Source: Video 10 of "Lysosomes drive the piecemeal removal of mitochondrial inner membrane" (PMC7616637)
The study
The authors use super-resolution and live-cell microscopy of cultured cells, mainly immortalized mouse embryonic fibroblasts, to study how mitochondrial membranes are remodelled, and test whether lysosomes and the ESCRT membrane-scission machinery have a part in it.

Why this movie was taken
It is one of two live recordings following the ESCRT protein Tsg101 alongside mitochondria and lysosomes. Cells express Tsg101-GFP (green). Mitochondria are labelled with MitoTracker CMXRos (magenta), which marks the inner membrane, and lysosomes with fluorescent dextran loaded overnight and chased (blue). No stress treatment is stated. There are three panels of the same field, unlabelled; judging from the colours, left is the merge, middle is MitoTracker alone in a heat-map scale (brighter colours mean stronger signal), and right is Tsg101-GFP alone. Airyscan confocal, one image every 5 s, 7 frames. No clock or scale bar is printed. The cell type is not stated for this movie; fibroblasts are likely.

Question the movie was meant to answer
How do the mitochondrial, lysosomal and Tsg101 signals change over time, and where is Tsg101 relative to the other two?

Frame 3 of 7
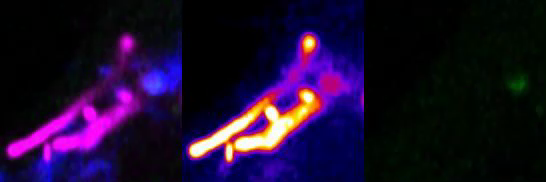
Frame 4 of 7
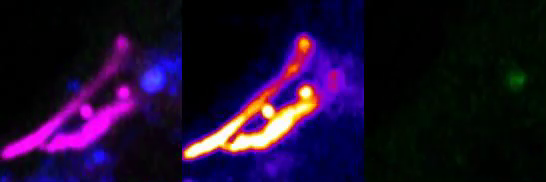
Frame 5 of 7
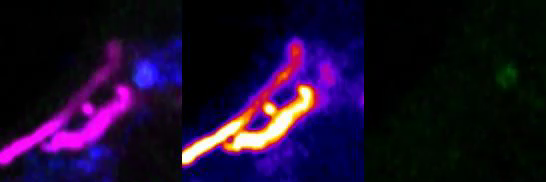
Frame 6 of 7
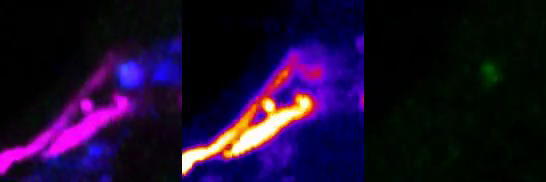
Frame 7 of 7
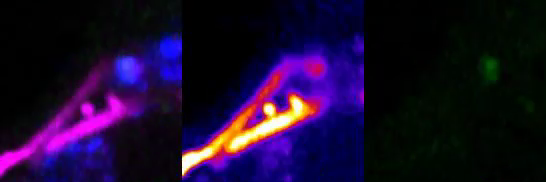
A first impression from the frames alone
A faint MitoTracker-positive arc links the mitochondrial end to the spot on the lysosome, and the spot ends up on the lysosome's far side. In frame 5 the weakly labelled mitochondrial end and the lysosomal MitoTracker spot are apart. In frame 6 the lysosome arrives and the signal is drawn out between them. In frame 7 a thin faint arc runs from the mitochondrial end to a compact spot on the side of the lysosome away from the mitochondrion. Inference: this may be a narrow inner-membrane tether, a mitochondrial tip wrapping over the lysosome, or a lysosome that turned after contact. A tip wrapping the lysosome would be an unusual contact geometry, different from a lysosome simply touching a mitochondrial flank. The spot existed from frame 1, so this contact did not create it. The mitochondrial end was also withdrawing before the lysosome came. Frame 6 has comb-like edges suggesting scan or motion distortion, so its elongation alone is weak evidence; the arc in frame 7 carries more weight.

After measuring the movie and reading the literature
Mitochondrial tip meets lysosome already carrying MitoTracker spot
In one recorded encounter, a fading mitochondrial tip reaches a lysosome that already holds a MitoTracker spot, which shifts to the lysosome's far side; a broad dim bridge joins them in the last two frames, but nothing shows whether it is a tether, a wrapping tip or simple overlap.

First, what cannot be tested: whether the tip is tethered to the lysosome, wraps it, or merely overlaps it. The movie has no depth, outer-membrane or matrix marker, and this is one event (1 of 1).

A thin mitochondrion's tip pulls back and dims over 30 s. Nearby lies a large dextran-filled lysosome carrying Tsg101-GFP and a weak MitoTracker spot. The first reader saw a faint thin arc join tip to spot in frame 7, with the spot on the far side.

The bridge is there, in 2 of 7 frames. The line from spot to tip is brighter than every direction away from the tip in frames 6 and 7, and in none of frames 1-5. The gap is about twice as bright as the same distance on the spot's other side, in heat-map and merge panels alike, and the published stills show it. This corrects my earlier argument from an any-route connection level, which was no higher in frame 7 than in frames 1-3 but followed mitochondrial flanks early on.

It is not thin: its width matches the mitochondrial shaft. In frame 7 it crosses a 16-pixel block smeared along the arc, with horizontal variation about 4 to 11 times lower than in other frames. So frame 7 is not better evidence than frame 6. Tip and spot are also closer then, so the bridge may simply be the dim mitochondrial end arriving.

The side change is seen. Relative to Tsg101 the spot moves from 7 px on the mitochondrial side to 9.5 px on the other, within the dextran outline wherever that could be measured, frames 5-7. Channel lag is unlikely, since the offset persists when the lysosome hardly moved. Whether the lysosome rolled or its contents drifted is untested; Tsg101 did not swing to the opposite side, which speaks against a simple rigid turn.

The favoured account is a mitochondrial end abutting or overlapping a lysosome already holding MitoTracker-positive material. Wrapping remains possible: Video 4 shows a mitochondrion arching around a lysosome. None of three other time-lapse movies shows an arc to a far-side spot by eye; an automated test in Video 3 was inconclusive.

The source paper prints this movie as Extended Data Fig. 10i, marking spot and Tsg101, without describing bridge or side change. Both markers are present from the first frame, so this clip alone does not show recruitment. End-on contact was filmed in 2017 (PMC5670236). What remains new is an unremarked detail of one event.

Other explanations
1. Tip wrapping over the lysosome: about 12%. For: broad bridge at the upper left with the spot beyond; Video 4 shows a mitochondrion arching round a lysosome. Against: no continuous rim resolved; spot pre-exists and lies within the ball. Deciding test (z-stack with membrane markers) cannot be run.
2. Narrow inner-membrane tether: about 8%. For: bridge in frames 6-7; the paper's model includes attached immature vesicles. Against: mitochondrial width (though blur would widen a narrow tether); no bridge detected in frames 1-5. Deciding test (outer-membrane marker or electron microscopy) cannot be run.
3. Compression or blur alone: about 5%. For: smeared block in frame 7. Against: frame 6, merge panel and published still all show signal.
4. Sequential-channel lag causing the side change: about 5%. For: lysosome moves about 17-20 px between frames 5 and 6. Against: the offset persists in frame 7 after a move of only about 4-5 px. Acquisition order not found in the Methods passages read.

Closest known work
PMC7616637 (opened; source, and nearest): lysosomes engulf inner membrane from a closely apposed mitochondrion, including attached immature forms; prints this event. Left over: the unremarked bridge and side change, n = 1.
PMC5670236 (opened): live SIM of a mitochondrion adhering by one end to a lysosome, lysosomes trapped in the mitochondrial network, and a ~90-nm tubular intermediate during transfer between two lysosomes. Same: end-on contact. Differs: no inner-membrane spot or Tsg101.
PMC10998583 (opened by keyword): thin mitochondrial tails pulled out and cut, giving matrix-excluded outer-membrane vesicles. Differs: force-driven fission, not lysosomal uptake of inner membrane.
PMC8429648 (abstract only): lysosomes recruited to mitochondrial division sites.

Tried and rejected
2D Gaussian spot fits: widths hit bounds. Dextran centroid from blue minus red: biased by neighbours and MitoTracker overlap; replaced by blue outline, frames 5-7. Haze ring round the main lysosome: contaminated by the spot. Any-route connection level: I first used this to argue that the bridge was unremarkable; its early routes follow mitochondrial flanks, and the direct test contradicts that use. Automated bridge test in Video 3: most picks were mitochondrial skirts (ratio about 1); the one separate spot gave 26/45 = 0.58 in frames 76 and 86, beside a saturated mitochondrion, so not a usable control. Pixel calibration not made; distances are in pixels.

